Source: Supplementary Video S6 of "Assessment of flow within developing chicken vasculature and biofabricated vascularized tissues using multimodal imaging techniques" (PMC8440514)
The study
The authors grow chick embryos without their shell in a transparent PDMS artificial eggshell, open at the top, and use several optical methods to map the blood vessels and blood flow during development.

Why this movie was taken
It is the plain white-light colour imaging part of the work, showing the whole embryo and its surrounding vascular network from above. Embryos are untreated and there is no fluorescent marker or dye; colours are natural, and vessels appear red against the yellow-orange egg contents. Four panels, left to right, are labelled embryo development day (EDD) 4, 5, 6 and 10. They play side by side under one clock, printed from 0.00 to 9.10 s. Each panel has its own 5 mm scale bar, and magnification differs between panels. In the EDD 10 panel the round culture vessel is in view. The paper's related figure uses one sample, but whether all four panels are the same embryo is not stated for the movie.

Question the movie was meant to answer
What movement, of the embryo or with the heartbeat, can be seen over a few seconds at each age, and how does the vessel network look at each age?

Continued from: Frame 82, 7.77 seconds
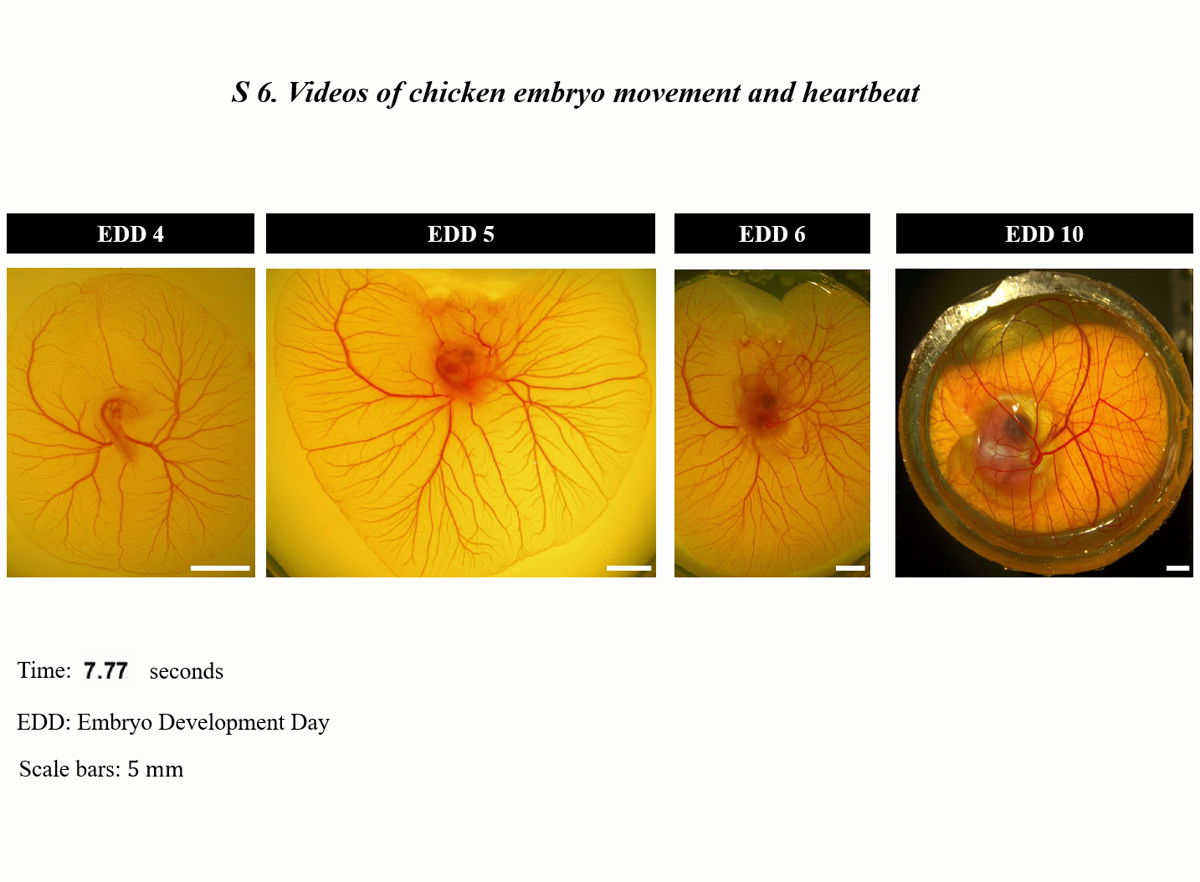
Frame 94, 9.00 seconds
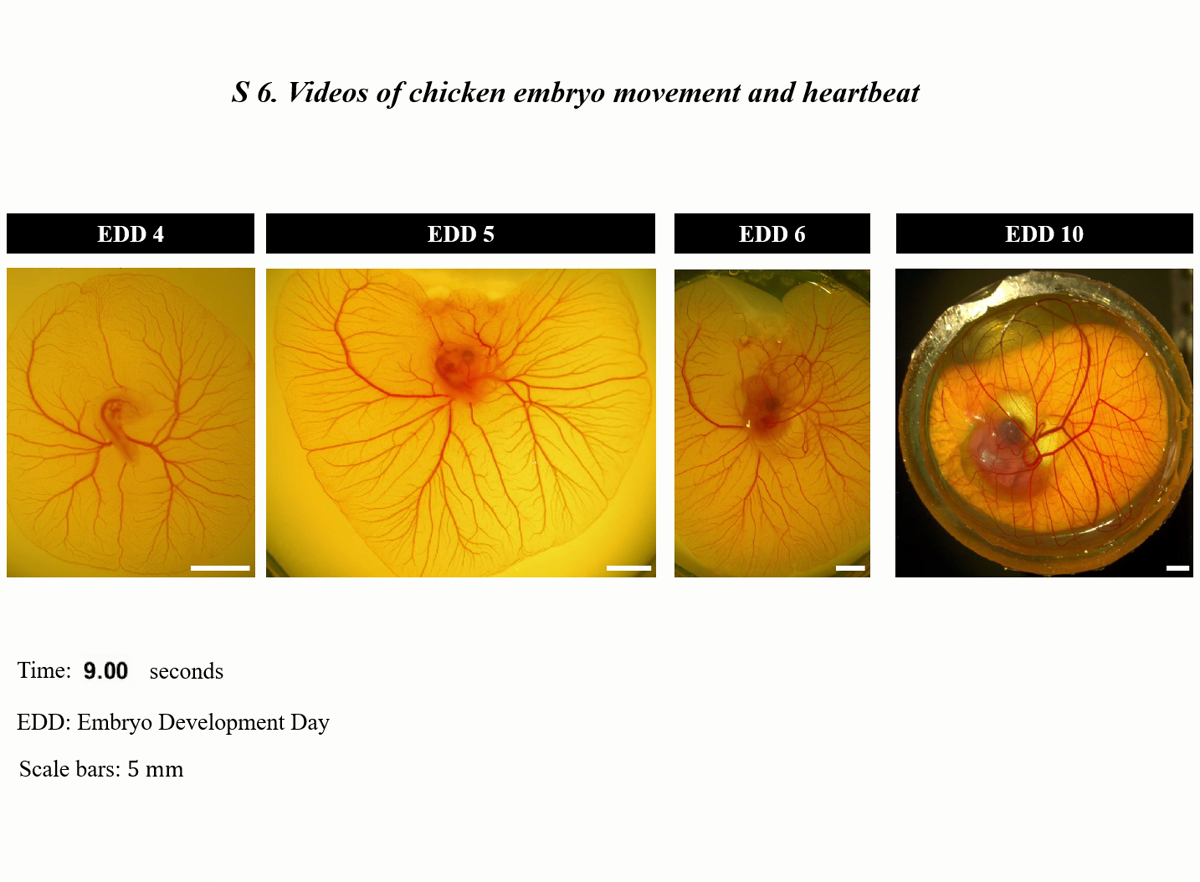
The EDD 10 embryo starts a fourth rocking excursion and is still displaced at 9.00 s. The head first moves back toward the trunk, by about a millimetre between 7.7 and 8.4 s, and the pale crescent at the head end widens from the start of the interval to a maximum near 8.6 s. By 8.4 s a pale pocket begins to open between the body and the large vessels. It grows as the trunks spread around it, while the clear zone on the far side narrows, probably because amniotic fluid is being squeezed across. From about 8.1 s the eye slides roughly 1.4 mm away from the vessels. The pocket among the trunks began opening near 3.0, 5.4 and 8.2 s in these last three excursions, which supports recurrent but irregular amnion contraction, with embryonic muscle still possible.

At EDD 6 the eye moves another 0.8 mm toward the vessel tangle, close to its starting place, and the membrane glint lost early in the movie returns. The embryo has therefore rolled back almost to its first posture. The red heart patch beside the eye is distinct and still flickers faintly.

The EDD 4 and EDD 5 hearts keep beating, about 1.5 and 2 times per second.

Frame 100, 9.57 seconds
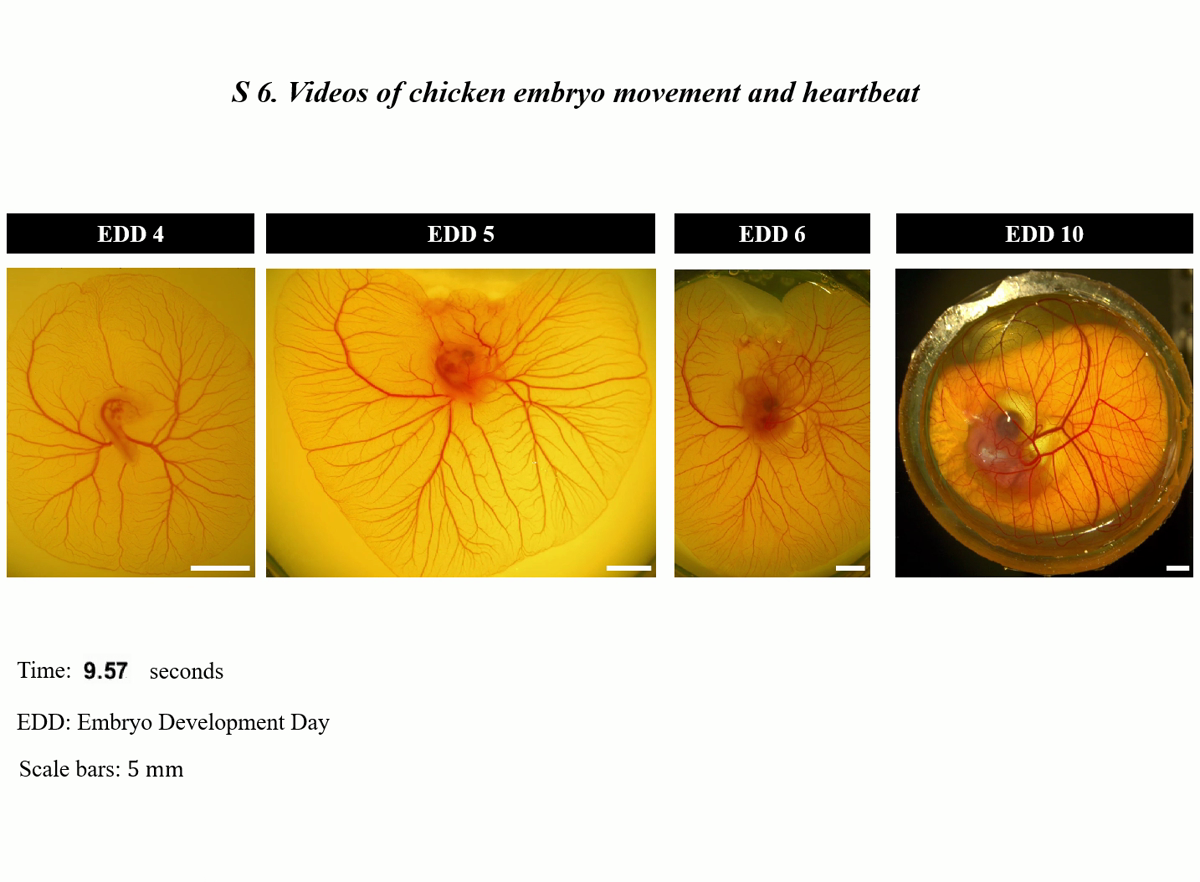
The EDD 10 embryo continues its fourth outward excursion and has not swung back by 9.57 s. Its eye moves roughly 0.7 mm farther from the large vessels and about 1.4 mm toward the head end of the sac, narrowing the crescent there, while the pale pocket on the vessel side stays open and the trunks remain splayed around it. The embryo therefore slides on a curved path rather than straight out, and the outer vessels still anchor the network. An outward phase of about 1.5 s again suits slow amnion contraction better than a heartbeat, although embryonic muscle cannot be excluded.

At EDD 6 the eye shifts about 0.4 mm away from the vessel tangle again, and the red heart patch becomes less distinct from the tissue around it. The slow shift fits the start of another roll; the heart's own faint, faster flicker probably rides on top of it.

The EDD 4 heart fills and empties once more, and the EDD 5 heart continues at about twice per second. Vessel paths stay constant at every age.

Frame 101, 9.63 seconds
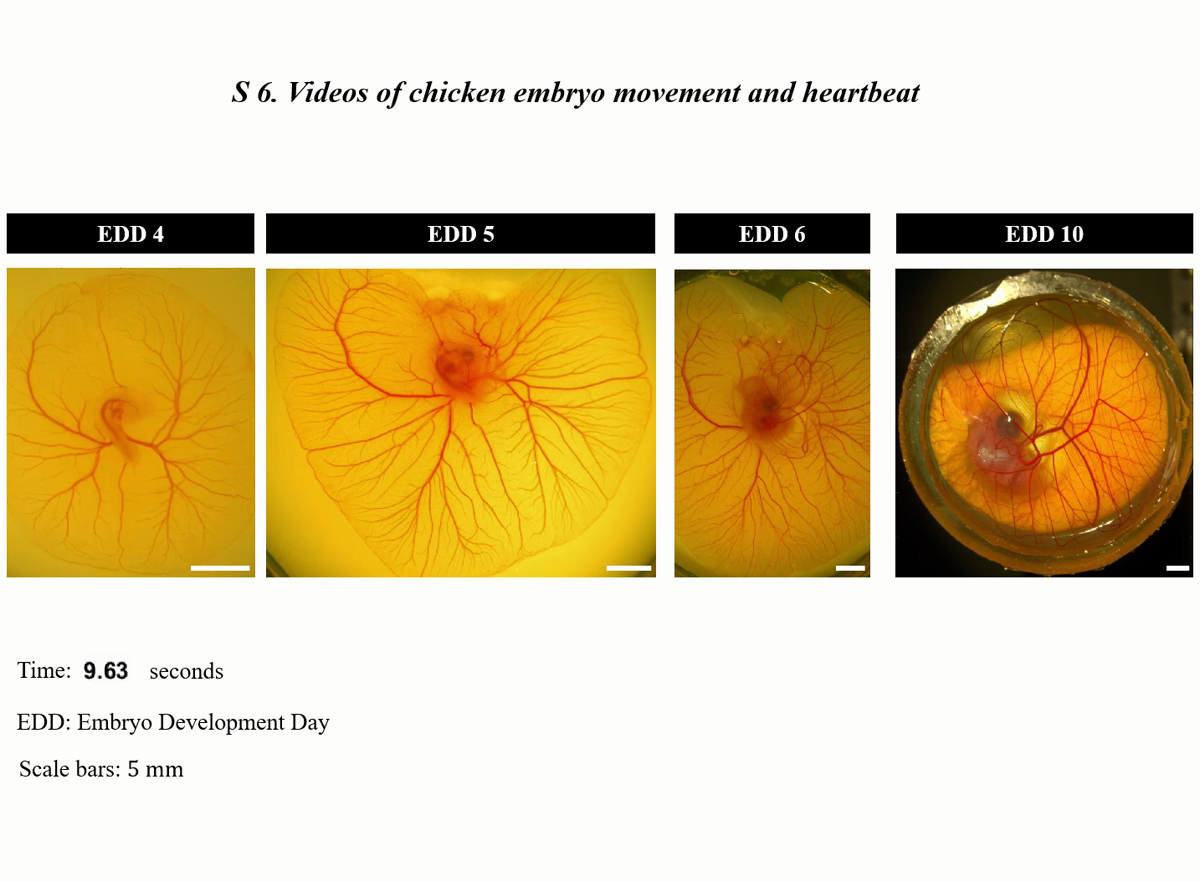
The EDD 10 embryo holds its displaced posture over this 0.06 s. Its eye, the pale pocket beside the body and the splayed trunks are essentially where they were at 9.57 s, so the fourth excursion has neither ended nor reversed, as expected for a movement that takes a second or more.

At EDD 4, the finest yolk sac vessels fade all at once while the trunks keep their paths and width. The whole panel brightens and softens together and looks as it did at the very start, so its clip has probably restarted; the capillaries have not emptied. The heart also looks paler, but this cannot be read as part of a beat across such a break. At EDD 5 and EDD 6 the panels run on without a break, and neither the heart patches nor the bodies change enough in one step to interpret.

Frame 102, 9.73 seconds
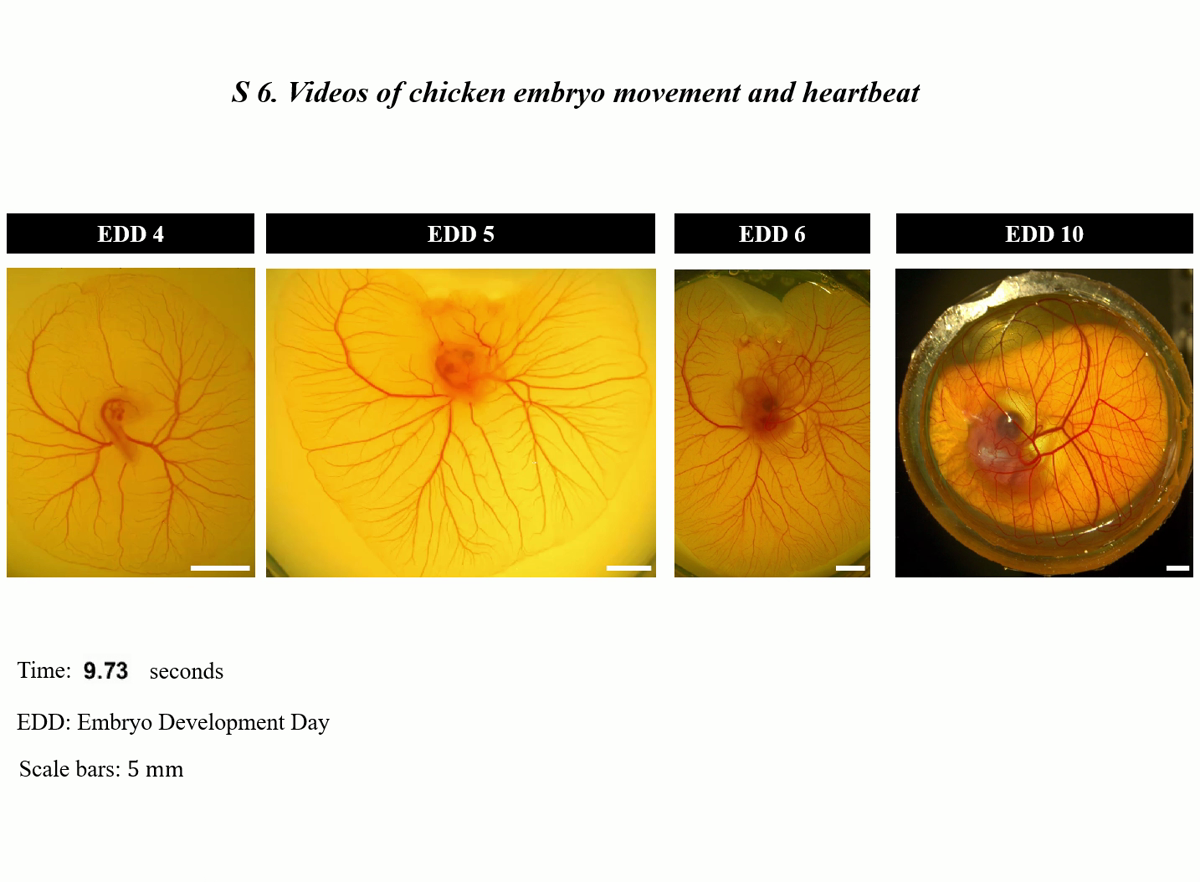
The EDD 10 embryo is still displaced, with its eye, open vessel-side pocket and splayed trunks almost unchanged over this 0.10 s. Nothing yet suggests that the fourth excursion is reversing.

At EDD 5, the finest yolk sac vessels fade while the trunks keep their paths and width, and the EDD 4 vessels regain definition. Each whole panel changes brightness and sharpness at once, so these are clip restarts, EDD 4 first and now EDD 5, and neither reports capillaries emptying or refilling. In the sharpened EDD 4 panel the heart chamber lying toward the trunk is dark with blood, so the heart is seen here as that chamber fills. The EDD 6 embryo shows no clear change in this step.

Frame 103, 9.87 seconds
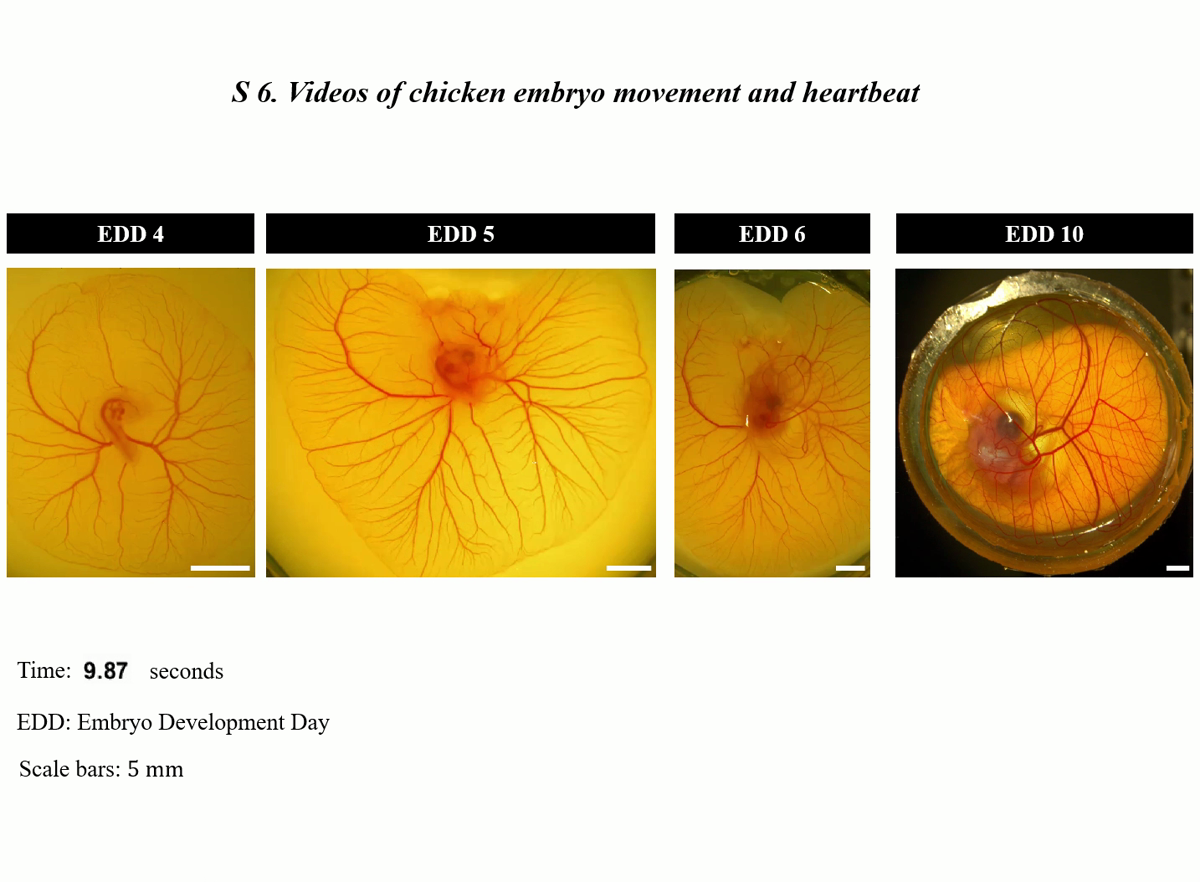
The EDD 6 embryo takes up a different posture within 0.14 s, but this probably isn't a movement it made. Its eye jumps about half a millimetre toward the vessel tangle, its blood-rich body looks narrower, and a bright glint appears on the membrane where the large vitelline trunk meets the body. The outer yolk sac vessels keep their paths, but the finest ones soften across the whole panel, as happened at EDD 4 and then EDD 5 just before. The panel now looks as it did at the very start, so this clip has restarted. A fast body twitch could be this quick, but would not soften distant vessels. The change therefore says nothing about heart filling or amnion contraction.

The EDD 4 heart, by contrast, makes a real change: the chamber toward the trunk pales as the chamber toward the head darkens, probably as blood passes from one to the next. The EDD 10 embryo stays displaced, with its vessel-side pocket open. At EDD 5 the fine vessels sharpen again panel-wide, which reports the restarted clip rather than capillary refilling.

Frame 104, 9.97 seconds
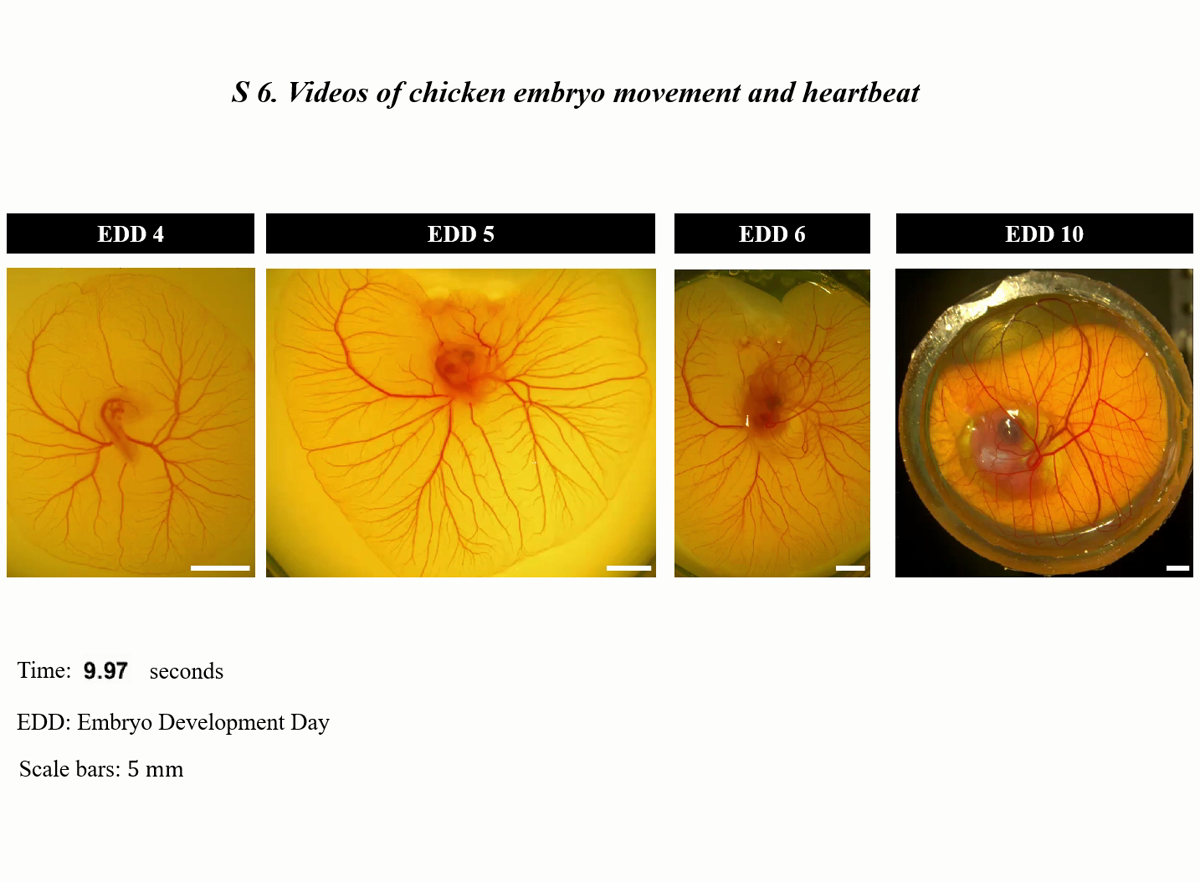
The EDD 10 embryo appears back in its resting posture, but it did not swing there. Within 0.10 s the clear zone on the body's far side is restored, the pale pocket beside the large vessels has almost closed, and the trunks lie against the body. The eye jumps by nearly 2 mm, while the outer vessels stay anchored. Earlier return swings needed several tenths of a second to move amniotic fluid back across the body, and the panel now looks as it did at the very start, so this clip has restarted, as the EDD 6 clip did just before. A sudden embryonic kick could be quick, but would be unlikely to reset the body, fluid and vessels together. The fourth excursion therefore ends without a measurable return and adds nothing to the amnion's timing.

The EDD 4 heart continues its beat: both chambers pale, the one toward the head still partly filled, with the rest of the panel steady. EDD 5 and 6 show no clear movement.

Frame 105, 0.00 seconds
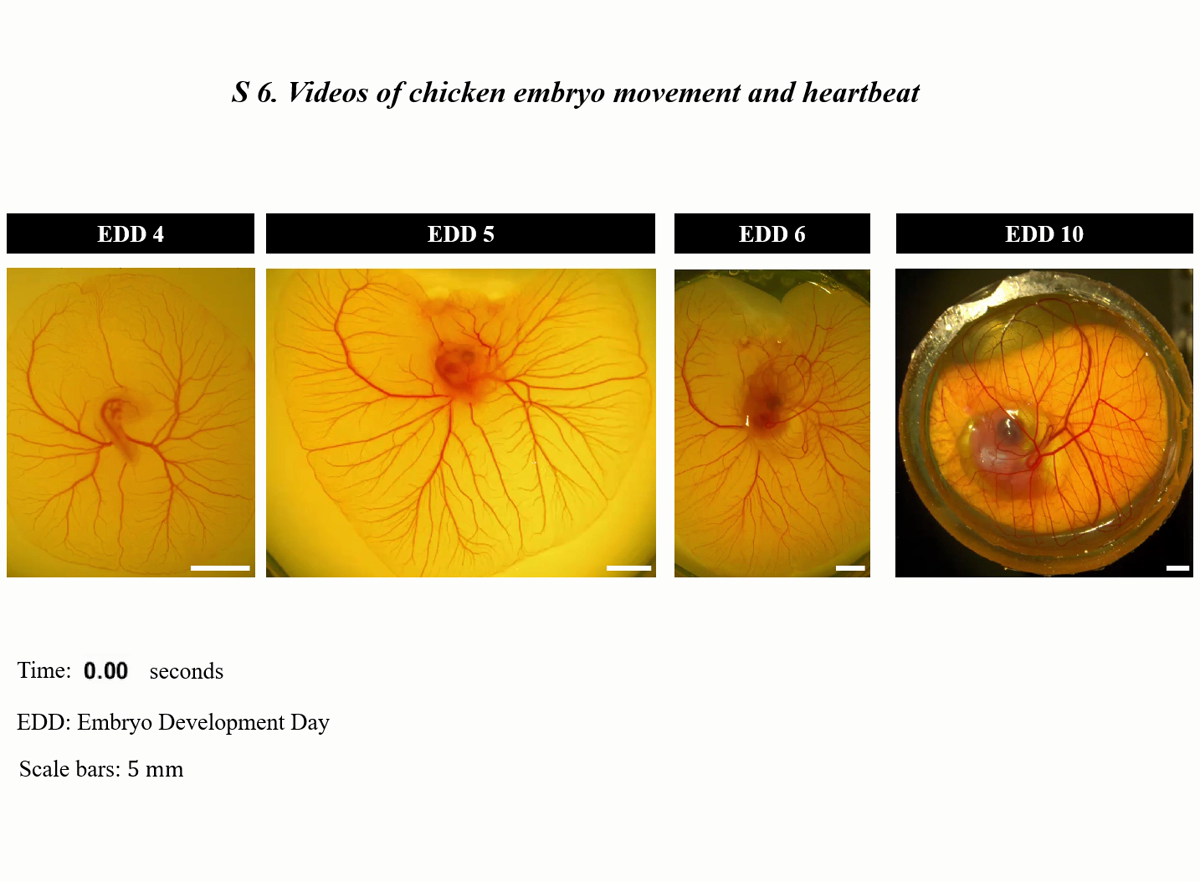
The EDD 4 heart finishes emptying: the chamber toward the head, still partly filled at 9.97 s, is now pale. None of the four bodies moves. The clock has returned to 0.00 seconds, so the recording has looped, which supports reading the abrupt whole-panel changes just before as clip restarts. The EDD 10 embryo's eye, clear fluid zone and adjacent trunks match the resting posture at 9.97 s, so no return swing followed the fourth excursion.

Over the recording, the EDD 10 embryo made three complete rocking excursions and an unfinished fourth, at uneven intervals of two to three seconds. Rhythmic amnion contraction shifting fluid around a vessel-tethered body is the likeliest cause, though embryonic muscle may contribute. At EDD 6 the whole embryo rolled more slowly, its eye wandering over about 2 mm and nearly regaining its starting place after some nine seconds, while its heart flickered about three times per second. The EDD 4 and EDD 5 hearts beat steadily, about 1.5 and 2 times per second, without moving the body. No EDD 10 heartbeat could be separated from the rocking. The vessel paths stayed constant at every age, as expected over seconds.

